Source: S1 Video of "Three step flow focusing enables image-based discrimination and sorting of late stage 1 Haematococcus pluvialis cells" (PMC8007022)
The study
The authors build a label-free glass microfluidic sorter for live cells of the green microalga Haematococcus pluvialis (strain SAG34-1b), a producer of the red carotenoid astaxanthin. The chip carries flow units that are meant to position cells before they are imaged and sorted.

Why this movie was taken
It views the part of the chip near its entrance, at flow focusing unit 1 (labelled FFU1 in the frames), which lies upstream of a flow rotation unit. A mixed-stage population, pre-filtered through 70 µm pores, is suspended in 20% polysucrose in water; the same buffer is used as the lateral sheath fluid. It is a single colour transmitted-light view with no fluorescent marker: green comes from chlorophyll, red from carotenoids. Cells are roughly 10-30 µm across depending on stage. No clock or scale bar is visible; the frame interval, flow rates and playback speed are not given for this movie.

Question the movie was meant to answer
How densely are cells distributed at the chip entrance, and how do their positions and paths change, if at all, at the junction?

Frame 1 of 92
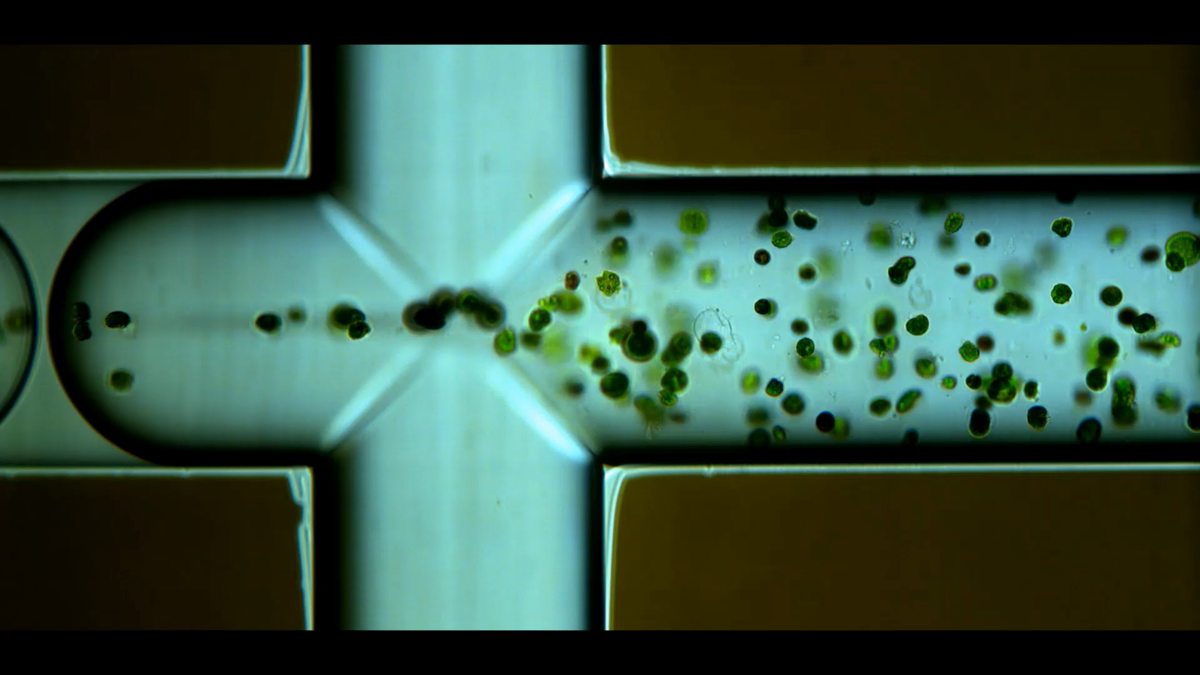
The system is a mixed-stage *Haematococcus pluvialis* suspension carried through a glass channel cross. Flagellated cells of this alga can swim, while under stress cells round up, thicken their walls and accumulate astaxanthin; no flagella are resolved here. Polysucrose probably slows settling by raising the medium's density and makes it more viscous, so flow should be laminar and carry cells along streamlines. Sheath buffer from the two side arms should squeeze the sample stream toward the midline, and the movie tests whether cells arriving scattered leave in an ordered line.

In this frame the crowded cells in the inlet arm occupy nearly its whole width and, judging by the mix of sharp and blurred cells, many depths. They are mixed: most are dominated by chlorophyll, some smaller ones are darker and probably richer in carotenoid, and one large cell lies against a small one. Pale, pigment-free outlines are probably empty walls or lysed cells. Several cells touch or overlap, which in projection need not mean adhesion.

At the cross the cells crowd into a narrow, overlapping band, and beyond it only a few sit spaced near the midline, with one clearly off axis. This pattern fits focusing already under way, although one still frame cannot show motion.

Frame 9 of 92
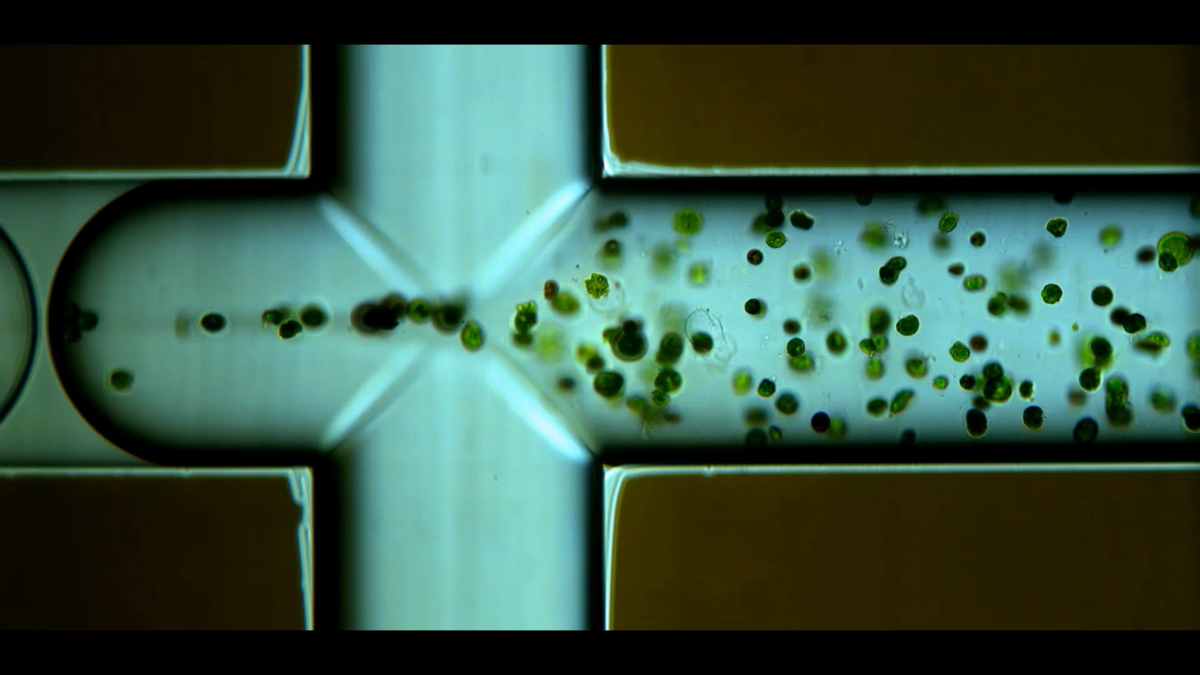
Sheath buffer is now visibly focusing the suspension, carrying all the inlet cells downstream and bending outer paths toward the midline. Inlet cells creep forward by less than one cell diameter and nearly keep their arrangement, as expected for laminar transport, with no obvious swimming. Most cells leaving the cross travel several times faster, and the chlorophyll-rich cell at the constriction moves inward as it joins the band. Added sheath volume and confinement to the faster central flow probably explain this acceleration, which also spaces cells out along the stream.

Speeds on the midline still differ widely. Two overlapping cells past the cross separate, so they were not firmly attached. A pale, blurred cell runs ahead of the leading dark one, while a small brownish cell moves only about twice as far as the inlet cells. They probably lie at different depths, meaning focusing here is mainly lateral; in a similar chip the first focusing unit makes a vertical sheet of cells, which a multi-layer unit then rotates (PMC8879709). A side-by-side pair at the rounded end barely advances while a single cell closes on it from behind, perhaps because they lie near the glass at the step into such a unit.

The off-axis cell noted earlier never moves, so it is probably stuck to the glass and is not evidence of incomplete focusing.

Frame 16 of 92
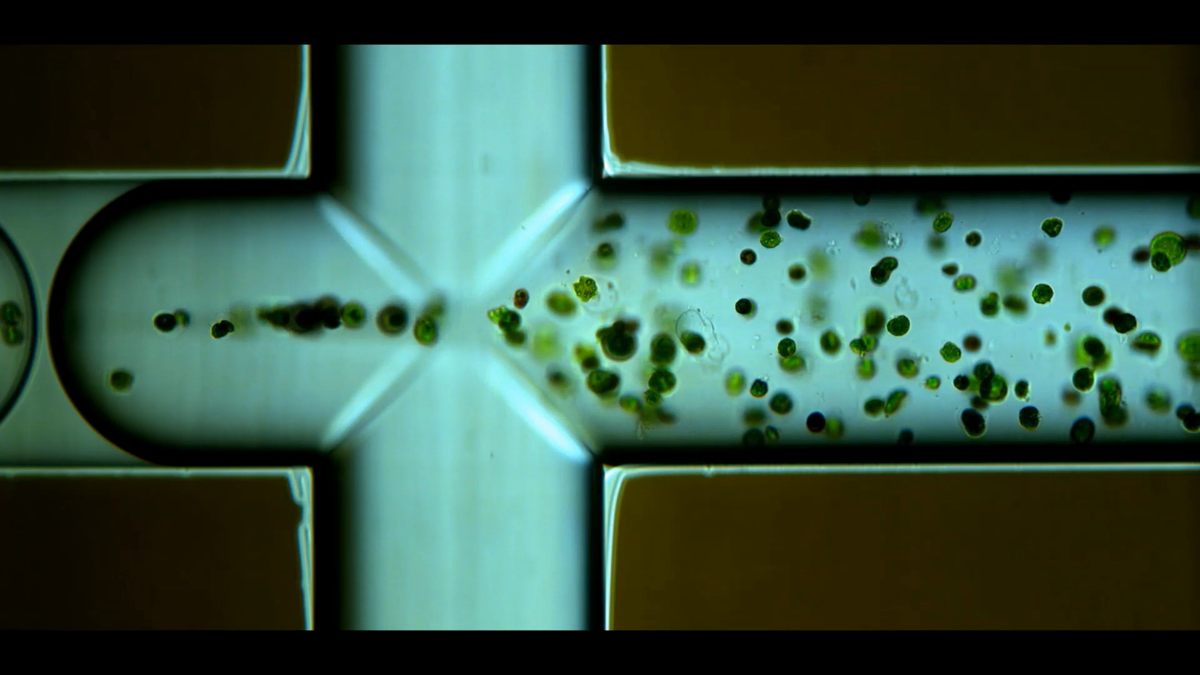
The flow keeps the cells narrowly aligned but is reshuffling their order along the stream. Just past the cross, the crowded dark group closes on a slower, blurred cell ahead of it. Farther downstream, a sharp dark cell passes the slow brownish one, while a small chlorophyll-rich cell draws away from both and nearly catches the next dark cell. The pale, blurred cell outruns them all and fades into the rounded end. Behind them, the oval green cell draws ahead of a blurred neighbour. Cells sharing a lateral position but lying at different depths would move at different speeds, being slower near the floor or roof. This supports mainly lateral focusing and qualifies my earlier note: acceleration spaces cells out, but unequal speeds also bunch them.

In the inlet, one empty-looking wall drifts slightly farther than the intact cell beside it, whereas another lags its intact neighbour by about a quarter. Empty walls cannot swim, so they act as passive tracers: flow layers alone can give such differences, and swimming need not be invoked.

The leading cells have apparently crossed the rounded end, the pair last and still side by side, as two green cells now appear beyond it. The off-axis cell remains fixed.

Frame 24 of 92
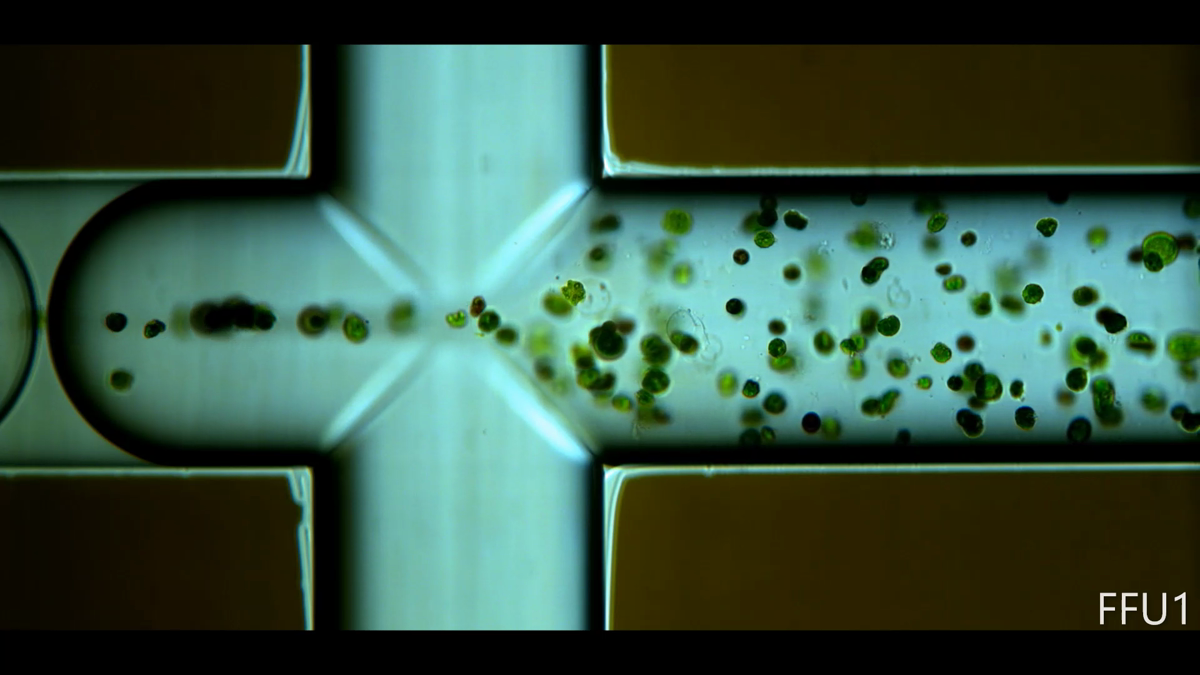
Cells keep streaming in one narrow line, but unequal speeds again reorder them, strengthening the view that the junction focuses them laterally and leaves them at different depths. A small chlorophyll-rich cell passes the leading dark cell and apparently reaches the far side of the rounded end, while the dark cell advances only steadily. The green cell was already about twice as fast before reaching that end, so it probably rides nearer mid-depth, where flow is quicker.

Farther back, the dark group briefly merges into one near-black mass, then lengthens again. Its cells are therefore probably stacked in projection, their pigments absorbing light in series, and not firmly clumped. The oval green cell leaves its blurred neighbour well behind.

At the constriction, a reddish, carotenoid-rich cell moves inward and passes a green one as it accelerates, while inlet cells creep and nearly keep their arrangement. Pigment type shows no consistent link with speed, and swimming need not be invoked.

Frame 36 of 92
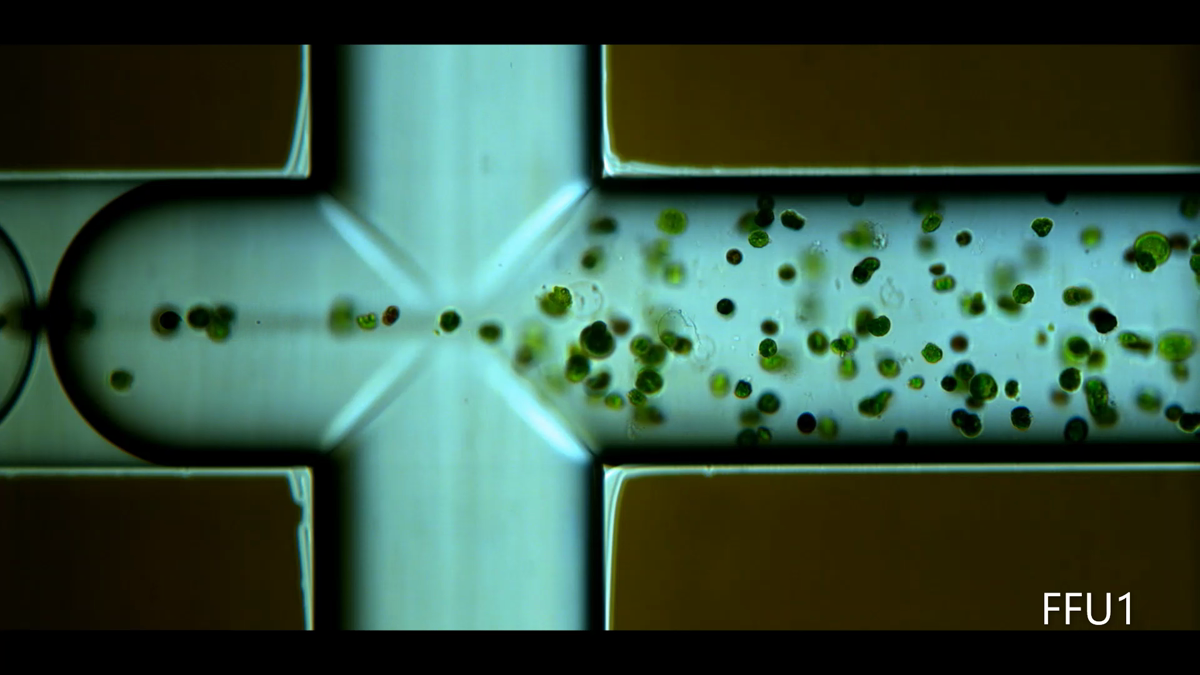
The dark group now breaks apart as the stream carries it, which strengthens the view that its cells were overlapping in projection and not bound together. The blurred, densely pigmented cells run ahead and speed up through the rounded end, while a sharply focused dark cell lags. A ringed, reddish-centred cell from behind then catches and overlaps that laggard. Cells therefore still occupy different depths and probably different flow layers, although blur alone does not predict speed: elsewhere, sharp cells gain on a blurred one.

The inlet cells meanwhile slow to roughly 60% of their earlier pace for about ten frames, while cells past the cross keep theirs. The sample inflow has therefore probably weakened relative to the sheath, for reasons the movie does not show, and fewer cells follow the dark group.

At the cross, a small chlorophyll-rich cell and a carotenoid-rich cell move off together at nearly constant spacing and close on that blurred cell. The green cell behind is still speeding up, so a gap opens between them. Entry timing, inflow and depth can thus produce both runs of cells and empty stretches, even though all remain near the midline. The off-axis cell remains stuck.

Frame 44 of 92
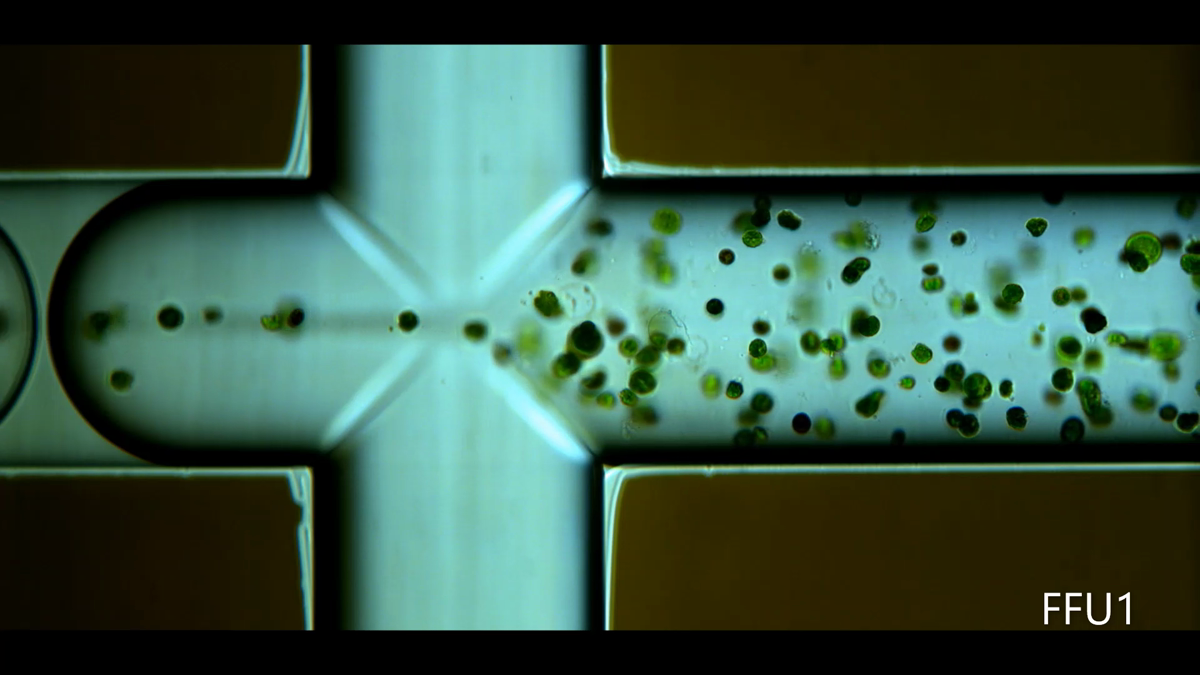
The focused cells share one lateral path but still move at very different speeds, so the stream keeps sorting itself by what is probably depth. The blurred, reddish-centred cell slides past the sharply focused laggard and disappears into the rounded end. A blurred green cell then passes the large dark cell and draws level with that same laggard.

The dark cell and a small one behind it fall back. The small one, probably the slow brownish cell seen from the start, moves only about twice as far as a typical inlet cell, whereas the carotenoid-rich cell behind it moves over ten times as far. Drag from a nearby floor or roof would explain this, although weak attachment or rolling on the glass is possible.

Behind them, the small chlorophyll-rich cell and its carotenoid-rich partner keep their spacing as they overrun a slower blurred cell, lengthening the gap to the green cell following. Lateral focusing therefore does not guarantee that cells arrive singly. Inlet cells creep on, sharply focused ones slowly gaining on blurred ones, so the flow is already layered before the cross.

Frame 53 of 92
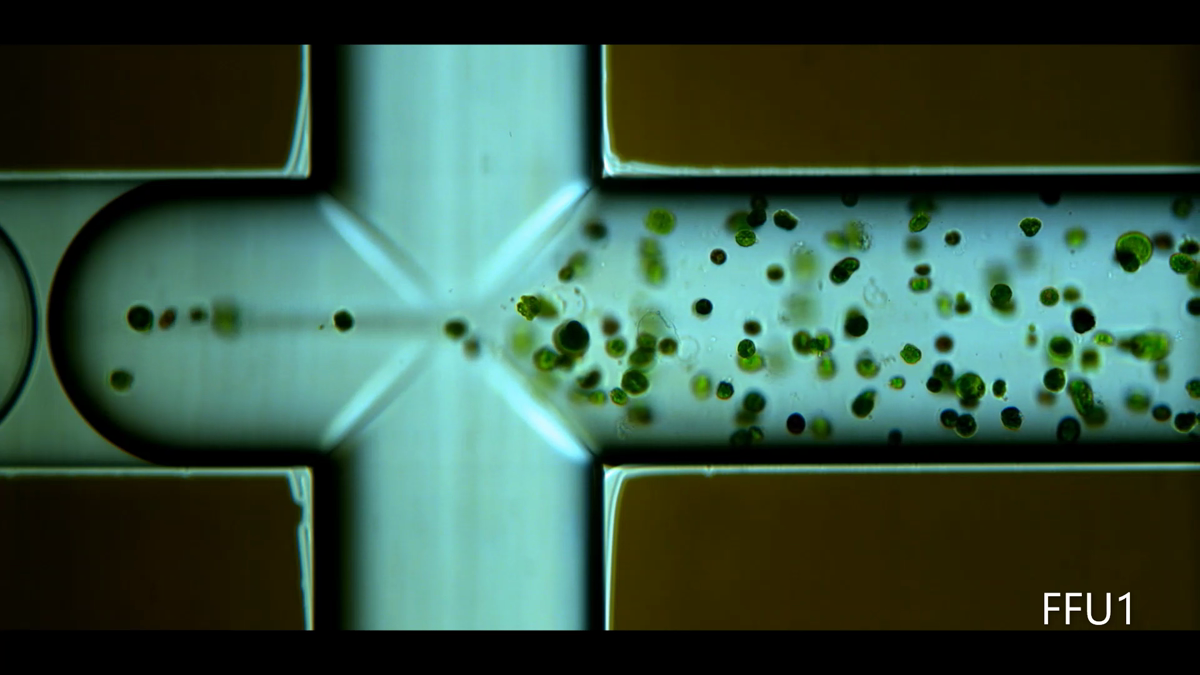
The flow keeps carrying cells along the same narrow path, with speed still set by more than lateral position. The small chlorophyll-rich cell and its carotenoid-rich partner leave the blurred green cell behind and overtake the slow small cell. Their spacing stays nearly constant, so they probably share a flow layer, although a loose attachment is possible. The green partner reaches the large dark cell and is barely visible separately, probably because the two overlap in projection. The earlier laggard and its blurred green neighbour have left through the rounded end.

The dark green cell following them advances with a tiny particle just ahead at a similar speed; such passive-looking debris supports transport by the fluid, not swimming.

At the constriction, a blurred reddish cell moves inward and gains on the green cell ahead, so spacing can shrink even as cells enter focus. At the inlet mouth, a chlorophyll-rich body slides clear of a blurred cell it had overlapped, so its lobed outline now stands out; it may be a sporangium or small cluster, perhaps turning in shear.

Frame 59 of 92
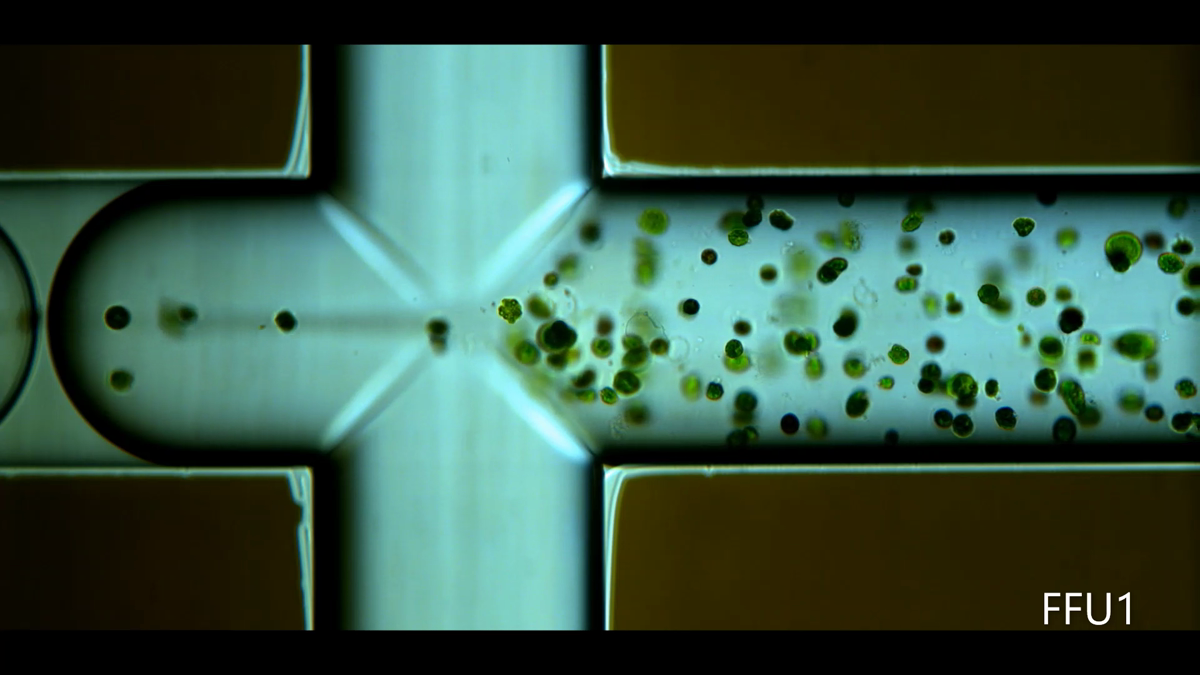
The carotenoid-rich cell and its green partner now overtake the large dark cell, so their apparent merger was overlap in projection and nothing held them together. First the green cell emerges ahead, then the carotenoid-rich one, and both speed up across the rounded end in that order. The dark cell only creeps. Cells on one lateral line but in different flow layers, probably at different depths, would behave this way.

Behind them, the blurred green cell passes the slow small cell, which now moves only a little faster than a typical inlet cell and is probably near the floor or roof. The dark green cell advances steadily, but the particle ahead draws slightly away, so their speeds are not as similar as I noted.

At the constriction, the reddish cell draws level with its green neighbour and overlaps it side by side: focusing can deliver two cells together. The lobed green body approaches next, still intact. Inlet cells move faster than before, sharp ones still sliding past blurred ones, so the sample inflow has probably risen.

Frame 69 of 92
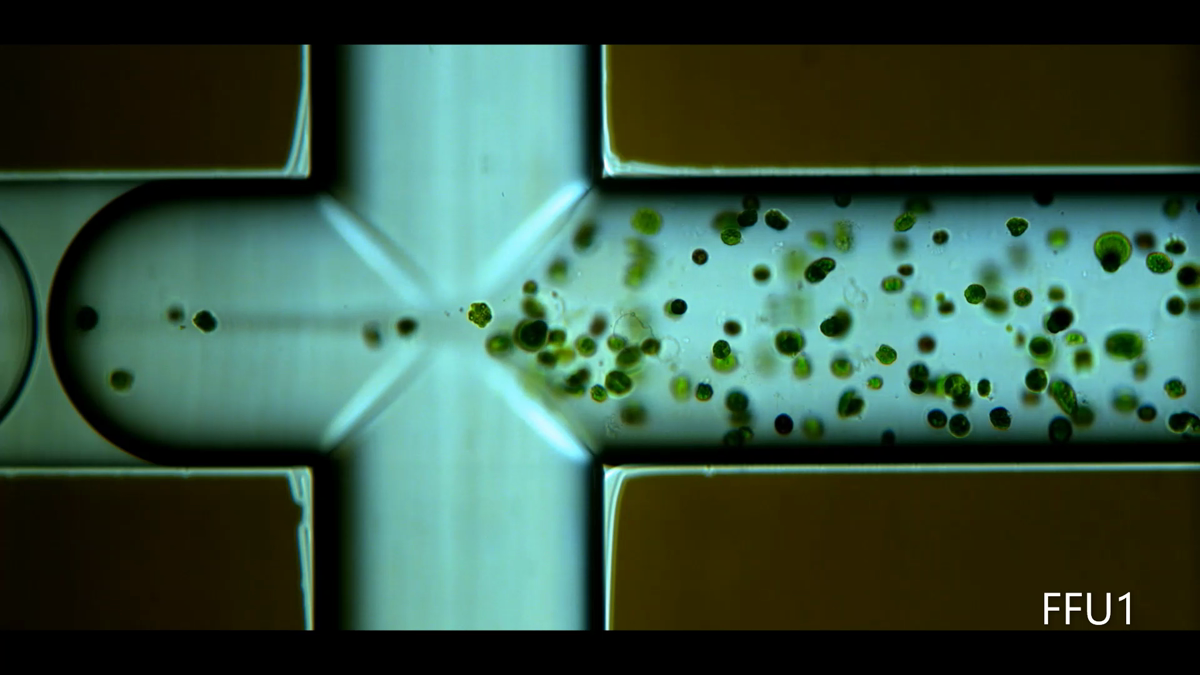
The flow now pulls apart the two cells that entered the focus side by side: the blurred, reddish cell covers about twice the distance of its sharper, darker green neighbour and takes the lead. They were therefore not firmly bound, and a pair delivered together can still separate downstream, probably because its members ride in layers of different speed.

Farther along, the dark green cell has nearly caught the slow small cell, which still moves only about as far as the inlet cells. The blurred green cell reaches the creeping dark cell and is then no longer visible on its own, so it is either hidden behind it or has gone through the rounded end.

The lobed green body outruns the inlet cells as it enters the constriction, yet its small rounded units stay together in the strengthening flow. This favours a truly bound structure over chance overlap, probably a sporangium holding daughter cells or a tight cluster, that would travel as one oversized particle.

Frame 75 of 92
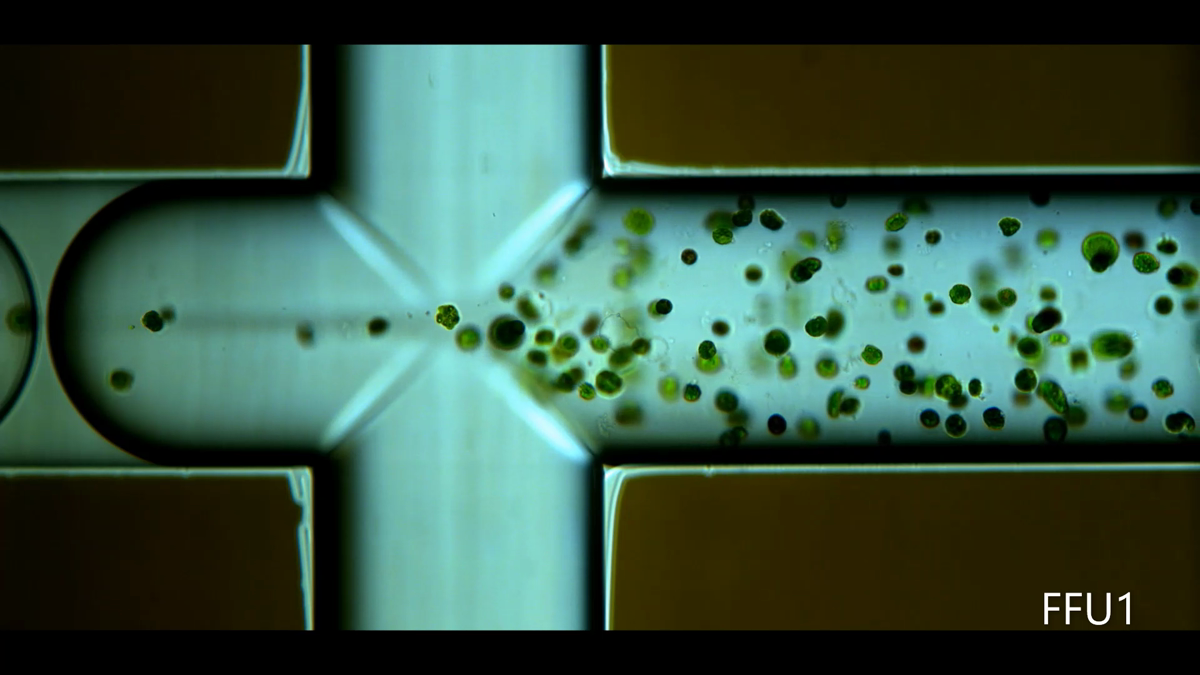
The bound cluster is now passing through the constriction whole: its small rounded units keep a rosette-like arrangement as it accelerates, moving farther than the inlet cells. This strengthens the sporangium or tight-cluster reading, since the same flow has separated cells that merely overlapped. Motile *H. pluvialis* cells are known to divide into 2–32 daughters (PMC4848535), though no enclosing wall is clear here. A green cell follows, bending inward, then a broad dark body with a small dense one overlapping it. Inlet cells now move nearly twice as fast as in the previous interval, so the sample inflow has probably strengthened, and cells are crowding close together into the focus.

Downstream, the former side-by-side pair keeps separating: the blurred reddish cell again covers over twice its green partner's distance, roughly doubling their gap. The dark green cell overlaps and then passes the slow small cell, so again they were not bound. That small cell does not speed up with the inlet, as expected if drag near the glass and the sheath-dominated flow set its pace. The creeping dark cell finally speeds away through the rounded end. A blurred green cell appears beyond it first, probably the one lost from view earlier.

